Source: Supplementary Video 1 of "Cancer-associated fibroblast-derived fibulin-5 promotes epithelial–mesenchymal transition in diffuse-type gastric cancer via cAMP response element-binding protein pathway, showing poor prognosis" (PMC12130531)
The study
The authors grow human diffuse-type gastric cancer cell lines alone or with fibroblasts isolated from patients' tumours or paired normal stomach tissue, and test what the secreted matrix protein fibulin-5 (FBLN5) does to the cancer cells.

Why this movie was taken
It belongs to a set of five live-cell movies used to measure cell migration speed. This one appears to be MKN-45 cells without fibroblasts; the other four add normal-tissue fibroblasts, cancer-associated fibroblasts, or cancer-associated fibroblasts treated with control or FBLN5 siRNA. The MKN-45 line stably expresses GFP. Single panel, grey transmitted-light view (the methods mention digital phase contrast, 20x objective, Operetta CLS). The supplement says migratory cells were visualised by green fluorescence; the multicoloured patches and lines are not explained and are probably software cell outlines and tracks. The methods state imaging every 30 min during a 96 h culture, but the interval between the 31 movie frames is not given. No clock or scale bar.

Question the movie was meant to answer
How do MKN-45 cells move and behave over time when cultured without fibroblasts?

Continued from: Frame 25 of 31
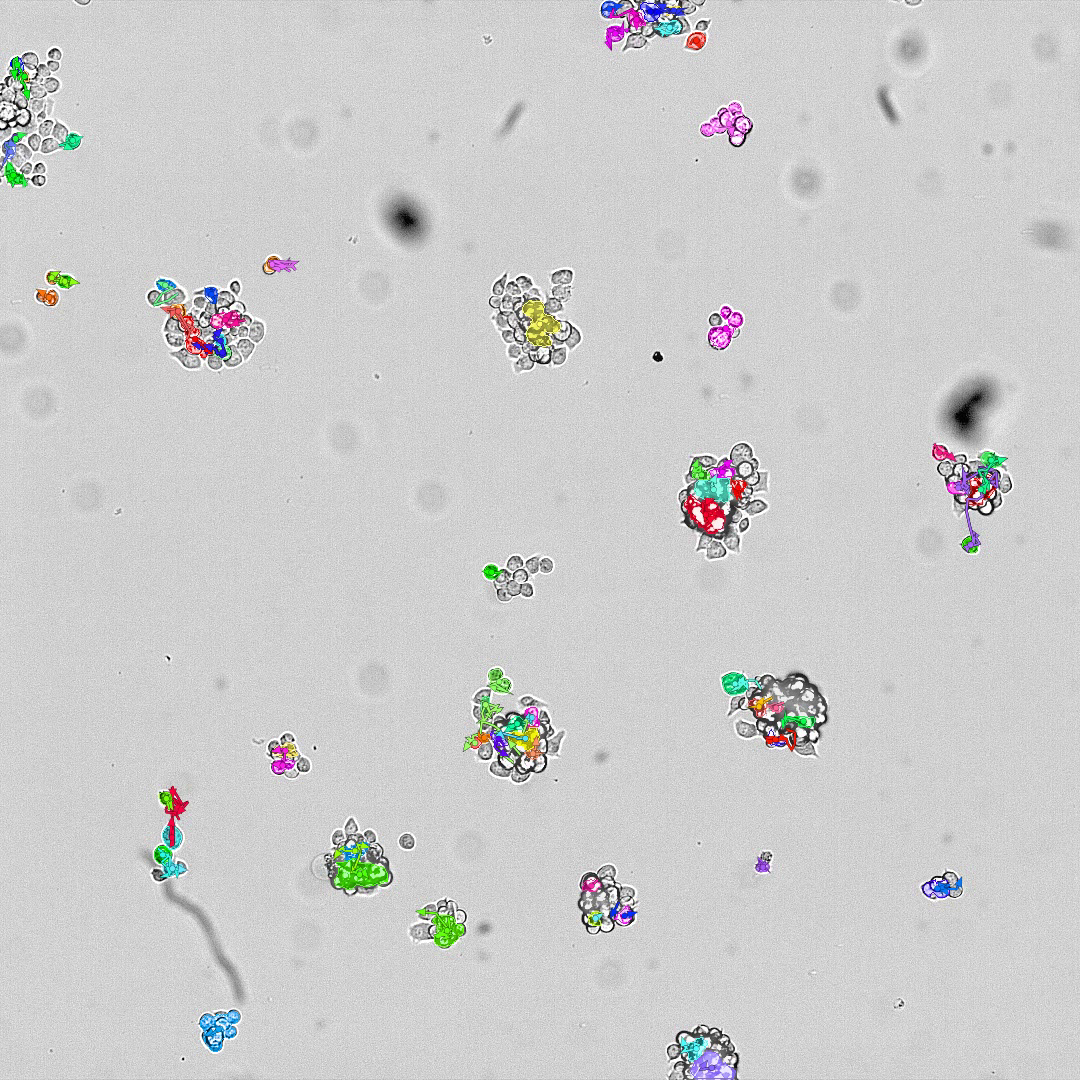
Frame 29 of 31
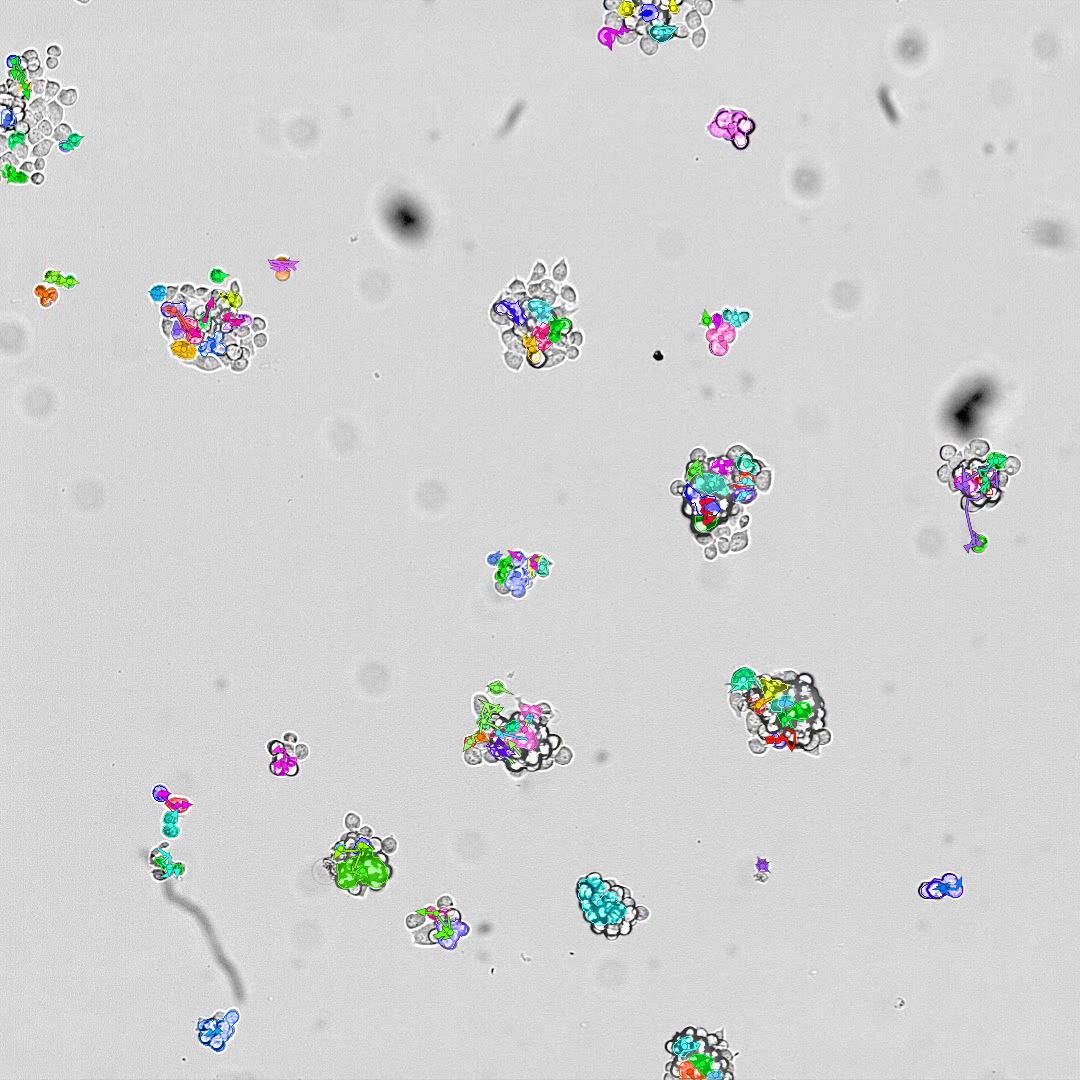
MKN-45 cells that had broken away are mostly being drawn back, so adhesion to neighbours is regaining the upper hand without fibroblasts. Beside the large right-hand clump, the teardrop-shaped cell comes free and rounds up about two cell diameters from the edge, then is gone. A cell at the nearest edge may be it, but that would be a long hop for one frame, so detachment is as possible. The cell below it tapers toward the clump and settles back against it. The round cell near the compact clump at the lower left closes its gap and makes contact, and the tapered cell above the far-right clump no longer stands apart. Returning probably reflects crawling with regained cell-cell adhesion, but random motion could also bring cells into contact.

Outward movement continues elsewhere. Tapered cells string out from the top of the upper central clump, and a few cells loosen below the curved clump, although its right-edge cells round up. Flat border cells of the left-edge clump stay fanned out as a loose sheet. One cell stays free below the far-right clump.

A string of small refractile beads juts from the right margin of the upper central clump and is gone a frame later, perhaps blebs or fragments of a dying cell.

The bottom-centre clump becomes a compact oval of rounded cells, as cortical tension and cell-cell adhesion would predict. Without fibroblasts, these cells can move, but their excursions remain short and often end at a neighbour.

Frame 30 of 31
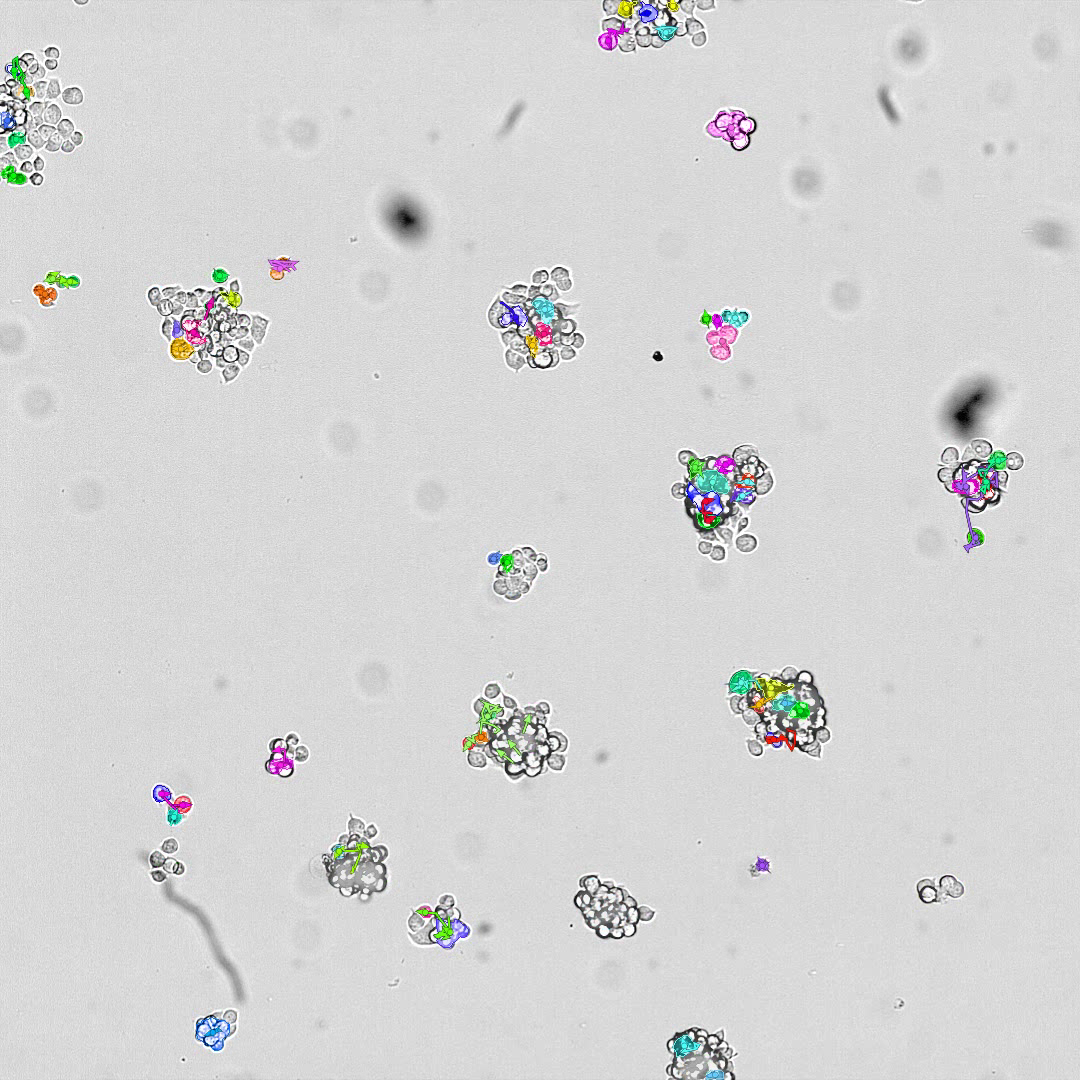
MKN-45 cells keep trading shape and contacts at clump margins, with little net travel, as expected if protrusion and retraction nearly balance without fibroblasts. The round cell standing off the top of the lower central clump hardly moves but now meets its neighbours, one of which reaches toward it with a tapered tip, so contact here is made partly from the clump's side. The tapered cells at the top of the upper central clump round up, probably as their integrin contacts let go.

Grip appears elsewhere at the same time: the top cell of the compact lower-left clump sharpens from round to pointed, and border cells of the left-hand clump become more angular. The free cell below the far-right clump is slightly closer but still apart.

Many software outlines vanish from cells that remain present, so their loss says nothing about death or GFP. Uncovered, the bottom-centre clump shows cells that pack tightly but remain individually rounded, with none spreading onto the dish.

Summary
MKN-45 cells balance three processes here: cell-cell adhesion and cortical tension that hold clumps together, integrin grip and actin protrusion that pull border cells outward, and division that enlarges groups. The molecules are inferred; only shapes and positions are visible. Times are frame numbers because the interval is unknown, and frame 31 repeats frame 30.

At frame 1 the cells are mostly round, single or clumped. By frames 5-9 clumps compact or merge, while a few cells leave the curved clump right of centre and the lower-left group briefly scatters. Around frames 13-17 border cells of several clumps flatten, become angular and loosen, and the lower-left group splits. Between frames 17 and 23 one lone cell crawls about two cell diameters toward a neighbouring clump, and another leaves the far-right clump, moving nearly three. By frame 25 more margin cells have stretched or separated, and by frame 30 several have rounded, rejoined or vanished. The area covered by cells rises about 2.2-fold, by division, spreading or both. The left-edge and upper central clumps now carry flat margins, whereas the bottom-centre clump stays compact. The lower-left group ends as two small groups and the far-right cell stays free, so not every separation is reversed.

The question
The movie answers it partly. Without fibroblasts, MKN-45 cells are active but poorly dispersive: they protrude, spread, leave and rejoin, mostly within a few cell diameters of a clump. Frames 9 and 25 show cells leaving, frames 17-23 show the two clearest single-cell crawls, and frames 25-30 show returns. Weak grip fits other work from gastric cancer cultures, in which MKN45 had lower integrin levels than a more fibroblast-responsive line (PMC10868052).

Speed cannot be read from this movie. It lacks an interval and scale bar, and outlines often cover several cells or switch identity, so tracks may mix crawling with relabelling. It also cannot show what fibroblasts or FBLN5 do; that needs the companion movies, measured identically.

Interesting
First, clumps diverge. The left-hand clump's footprint grows about 3.4-fold as its borders flatten, but the large right-hand clump's only about 1.7-fold while it mounds up. Border cells may access matrix or switch adhesion state. The pattern is clear, the cause uncertain. Blocking integrin β1, varying the coating, and staining paxillin and E-cadherin would test it.

Second, small groups grow unequally. The pair near the lower-left border reaches roughly eight cells, while the small pair right of the bottom-centre clump shrinks and one member turns grainy. A spiky cell on the large right-hand clump also gives way to dark bodies (frames 14-17), so death probably offsets some division. I am moderately confident, since overlap and joining affect counts. Two doublings would suggest days; 31 frames at 30 min would span only 15 h, so the movie probably skips time points. Nuclear labelling with a caspase reporter would test this.

Third, free cells often end at neighbours, and some vanish. Contact may favour survival or attachment, or clumps may attract cells; confidence is low because chance encounters could suffice, and the far-right cell moved away from its clump. Sparse single-cell plating, simulated random walks and clump-conditioned medium gradients would separate these.

